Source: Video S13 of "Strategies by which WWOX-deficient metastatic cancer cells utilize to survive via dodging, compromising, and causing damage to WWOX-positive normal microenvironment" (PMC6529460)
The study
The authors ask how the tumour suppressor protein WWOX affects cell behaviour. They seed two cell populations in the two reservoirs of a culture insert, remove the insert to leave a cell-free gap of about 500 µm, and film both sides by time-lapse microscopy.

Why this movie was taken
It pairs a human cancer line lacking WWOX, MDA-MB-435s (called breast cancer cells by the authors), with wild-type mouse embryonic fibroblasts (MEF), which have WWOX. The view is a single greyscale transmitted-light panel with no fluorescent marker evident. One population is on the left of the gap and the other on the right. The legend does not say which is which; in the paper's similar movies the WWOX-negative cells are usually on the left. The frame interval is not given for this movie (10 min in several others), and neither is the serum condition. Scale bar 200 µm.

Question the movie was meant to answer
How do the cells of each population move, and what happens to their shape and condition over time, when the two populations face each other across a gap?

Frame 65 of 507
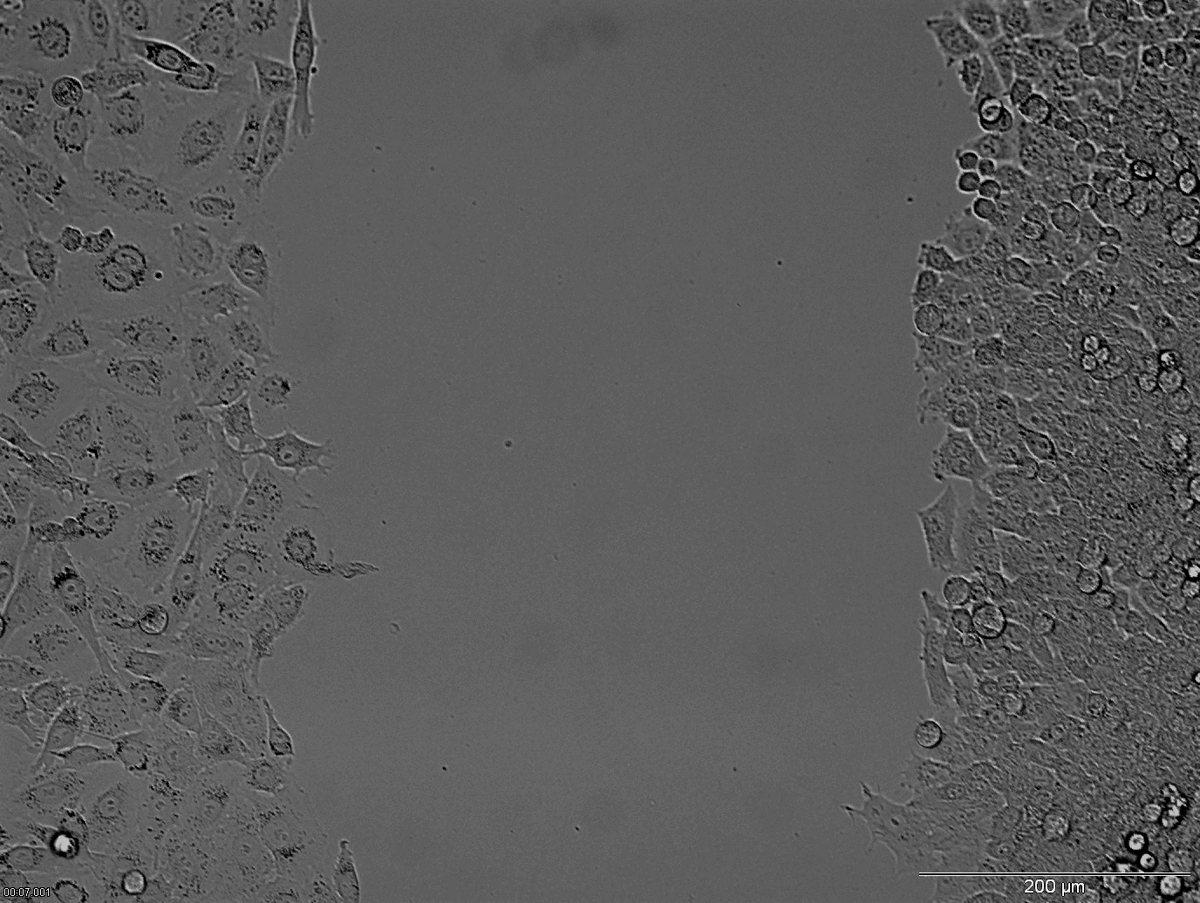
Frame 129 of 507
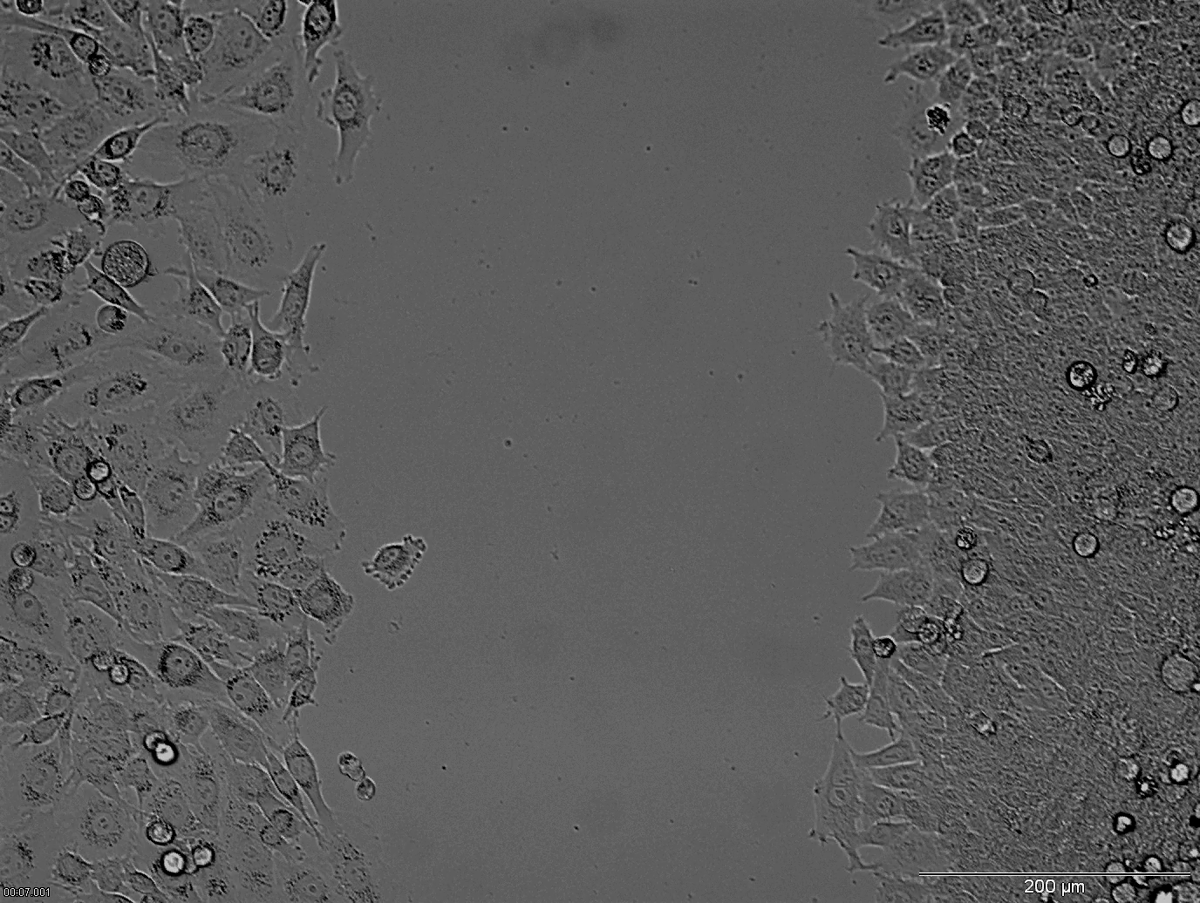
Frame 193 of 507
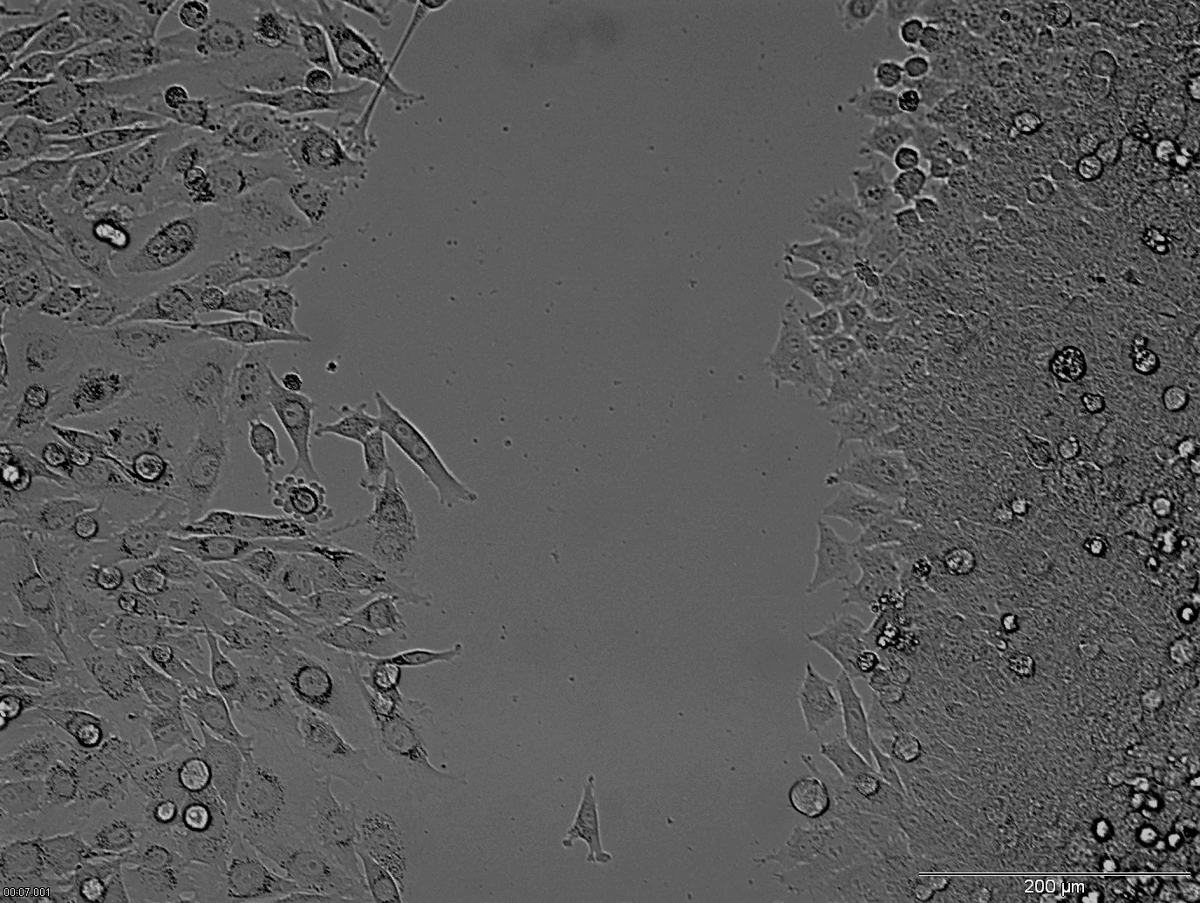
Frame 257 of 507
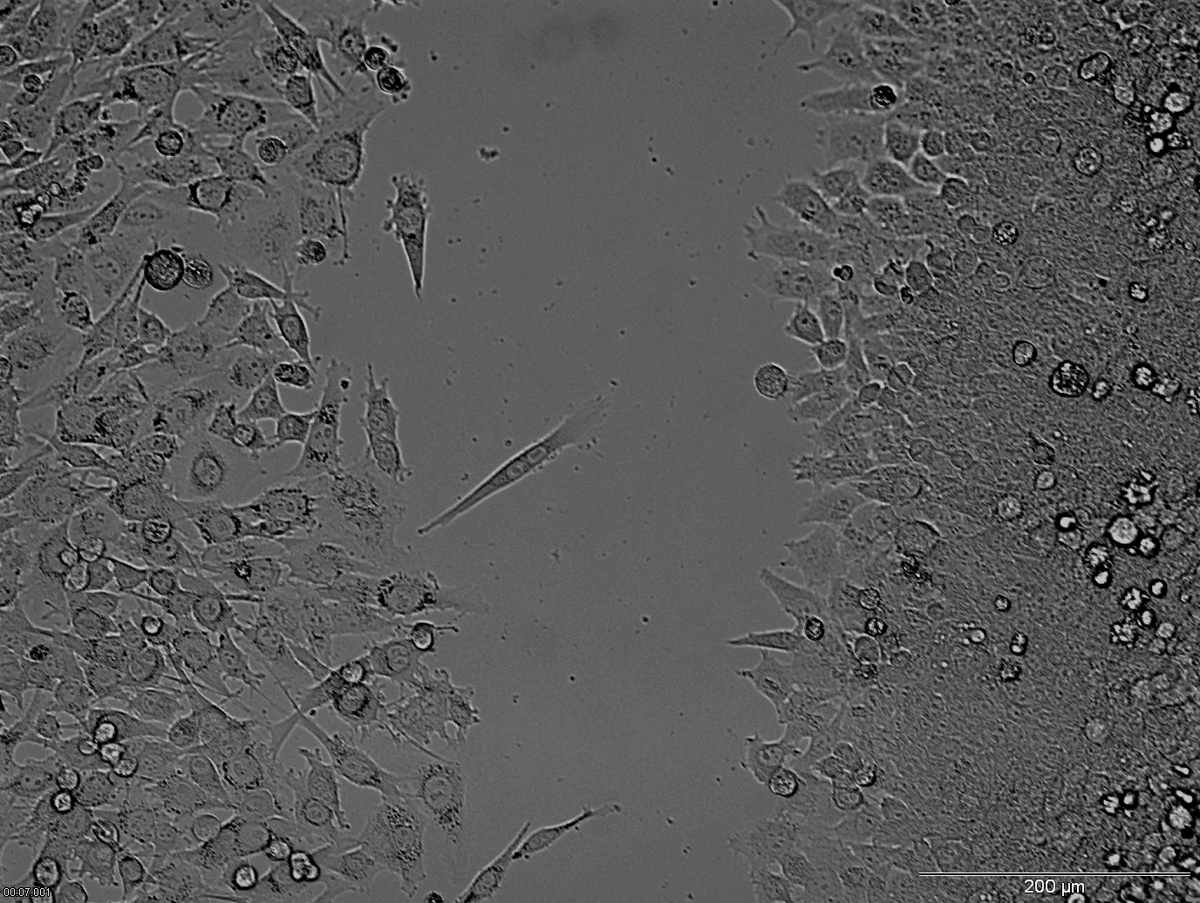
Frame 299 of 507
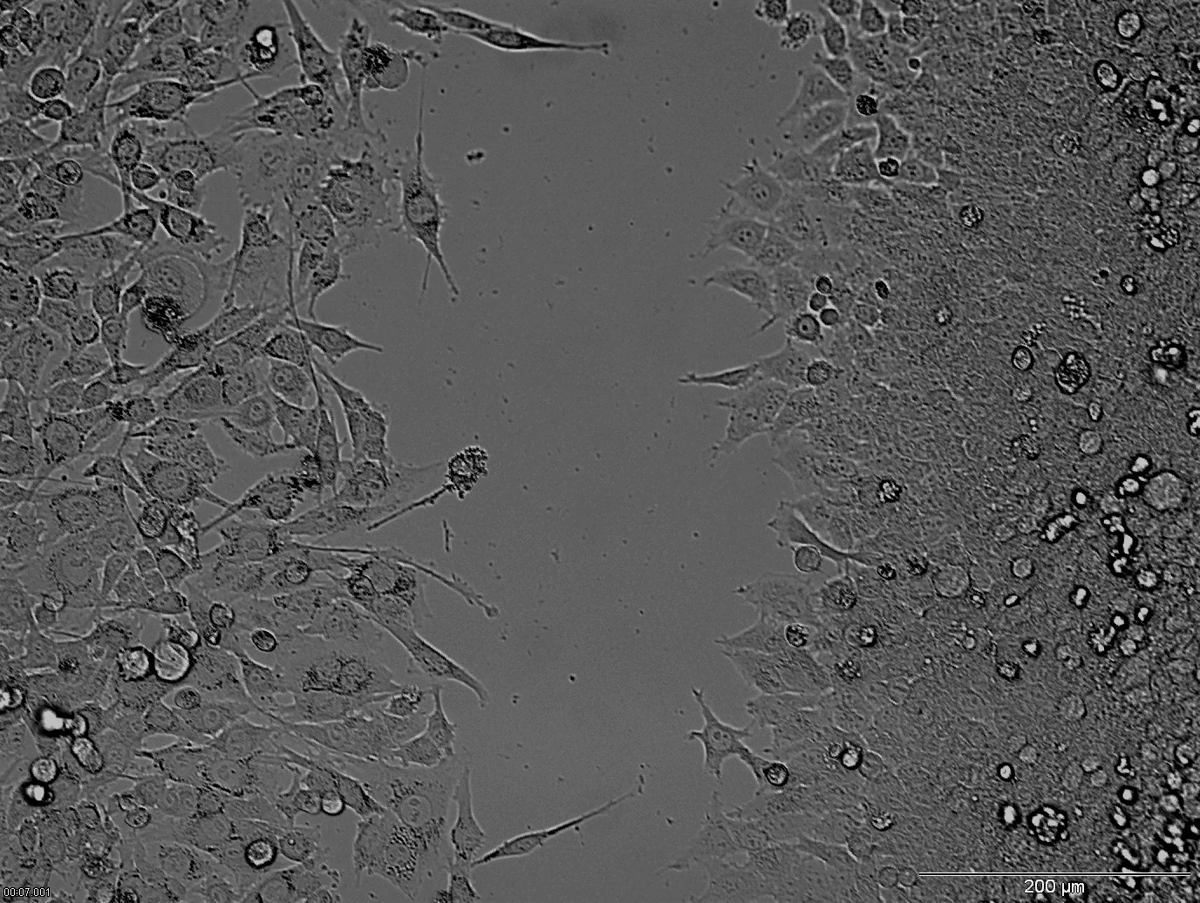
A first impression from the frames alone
Round bodies accumulate farthest from the opposing cells, not at the facing edge. Frames: bright round bodies are first conspicuous near the lower outer corner of the right sheet, multiply from about 257, and by 441-507 crowd its outer third while the front strip keeps mostly flat cells. Inference: a short-range toxic signal diffusing from the left population should act most strongly at the facing edge, so this pattern favours crowding, extrusion, local exhaustion or seeding density. It does not exclude a well-mixed signal to which dense cells are more sensitive. The bodies are not proven dead.

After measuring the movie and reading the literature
Rounded cells pile up in sheet interior
In the sheet on the right, bright rounded cells gather deep inside rather than at the edge facing the other cells, but a weaker version appears when normal cells face only normal cells, so the pattern alone says nothing specific about a signal from across the gap; crowding is the simplest but untested cause.

First, what could not be tested: late cell density deep in the sheet cannot be counted, no death dye was used, and no movie shows the right-hand cells alone at the same density. The position of the round bodies is seen; its cause is not.

The position is clear. Of 322 long-lived bright bodies tracked in the right sheet, 2 first appeared within 55 µm of the front and 12 within 110 µm, and rates per area rise steadily inward in later frames. Bodies drift slightly toward the gap, so they were not swept away from it, although 141 of 769 shorter tracks were first seen at the image edge and some may have come from outside.

Two corrections shrink the effect. Brightness partly reports height: condensed bodies at the front lie in focus and look dark and granular. Pooling dark and bright leaves about a ten-fold rise instead of about two hundred-fold, and another contrast setting gives other values. Nor are all bodies dead: some divide in two, at the front and on top of the deep sheet. Clusters are patchy, and one was there at frame 1.

The key comparison is S11, wild type facing wild type. Bodies increase inward on the left at all three times and on the right at two of three; right side late is nearly flat. An opposing WWOX-negative population is therefore not required for such a pattern. The control is shallower, so it does not account for the full steepness here. S9 and S14 are weak or uneven, and S2 is even up to its front, so the pattern is not general: it was clear in 1 of 4 movies measured.

Crowding is the simplest account: front cells flatten while the interior piles up, and crowding-driven extrusion is known in epithelia (abstracts). Against it, the first frame shows denser cells only between about 37 and 150 µm, with lower counts deeper, where boundaries fade, and dense S2 sheets show no gradient. A well-mixed factor acting on crowded cells stays possible. Lack of a front peak argues against a short-range toxin, but says little about a signal diffusing across the field for hours.

The paper reports apoptosis mainly in wild-type cells here, without position or density in the passages read. Fig. 6 pools each side, and its wild-type control prints counts of 20-29% though plotted near zero. A 2021 paper from the laboratory repeats the pairing without depth in the passages read. The result is a caution: death counts per side need a density-matched control.

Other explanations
1. Well-mixed signal from the left cells acting more on dense cells: about 20%. For: main gradient steeper than S11's; the authors report killing in co-culture. Against: an inward gradient also occurs without WWOX-negative cells. Needs matched right-alone and conditioned-medium controls, which do not exist here.
2. Short-range toxic signal strongest at the facing edge, as main cause: about 5%. Against: 2 of 322 long tracks began in the first 55 µm and pooled bodies are fewest there late. Per-cell correction is incomplete. A signal diffusing over the field for hours would be nearly flat across the sheet (inference), so no front peak does not refute a diffusible signal.
3. Optical effect (bright above focus, dark in it): inflates the gradient; as sole cause about 5%, since pooling leaves it.
4. Retention, or bodies arriving from outside the right edge: contributes, alone about 5%. Drift is toward the gap, but 141 of 769 tracks were first seen at the edge.
5. Side identity: not stated. Cobblestone sheets of WT MEF in S11 and S2 look similar, supporting right = WT MEF, not proven.

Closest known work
Nearest opened: PMC8211909 (passages), same laboratory, MDA-MB-435s versus WT MEF, apoptosis of many MEF and few 435s cells. What is left as new: only the position of round bodies within the sheet, and its presence in the WT/WT control.
PMC6529460 (source, passages): same movie; death reported, not its position.
PMC12571905, PMC7619646 (abstracts only): crowding makes epithelial cells extrude and die; same principle, different tissue.
PMC7498264 (abstract only): expanding epithelial sheets have a dense, near-quiescent core; same geometry, not death.

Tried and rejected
Ring-template detectors fired on texture and borders. The DoG bright detector misses grey mitoses and dark in-focus bodies, so a dark detector was added. One cross-movie run returned no output. S2 lettering was detected as bright bodies, and late S9 and S14 fronts fail once left cells cross. S9 early: 5.30, 3.47, 3.64, 6.37 and mid: 5.06, 4.46, 4.78, 6.20, 6.71, 6.15; S14 early: 2.89, 2.99, 3.37, 4.77 and mid: 2.72, 1.74, 2.53, 2.46, 4.28; S2 last, first three bins: 11.22, 11.06, 11.77: weak or no depth pattern. Absolute densities are not compared between movies because contrast was rescaled. Late deep density correction and track-by-track separation of death from mitosis could not be done.

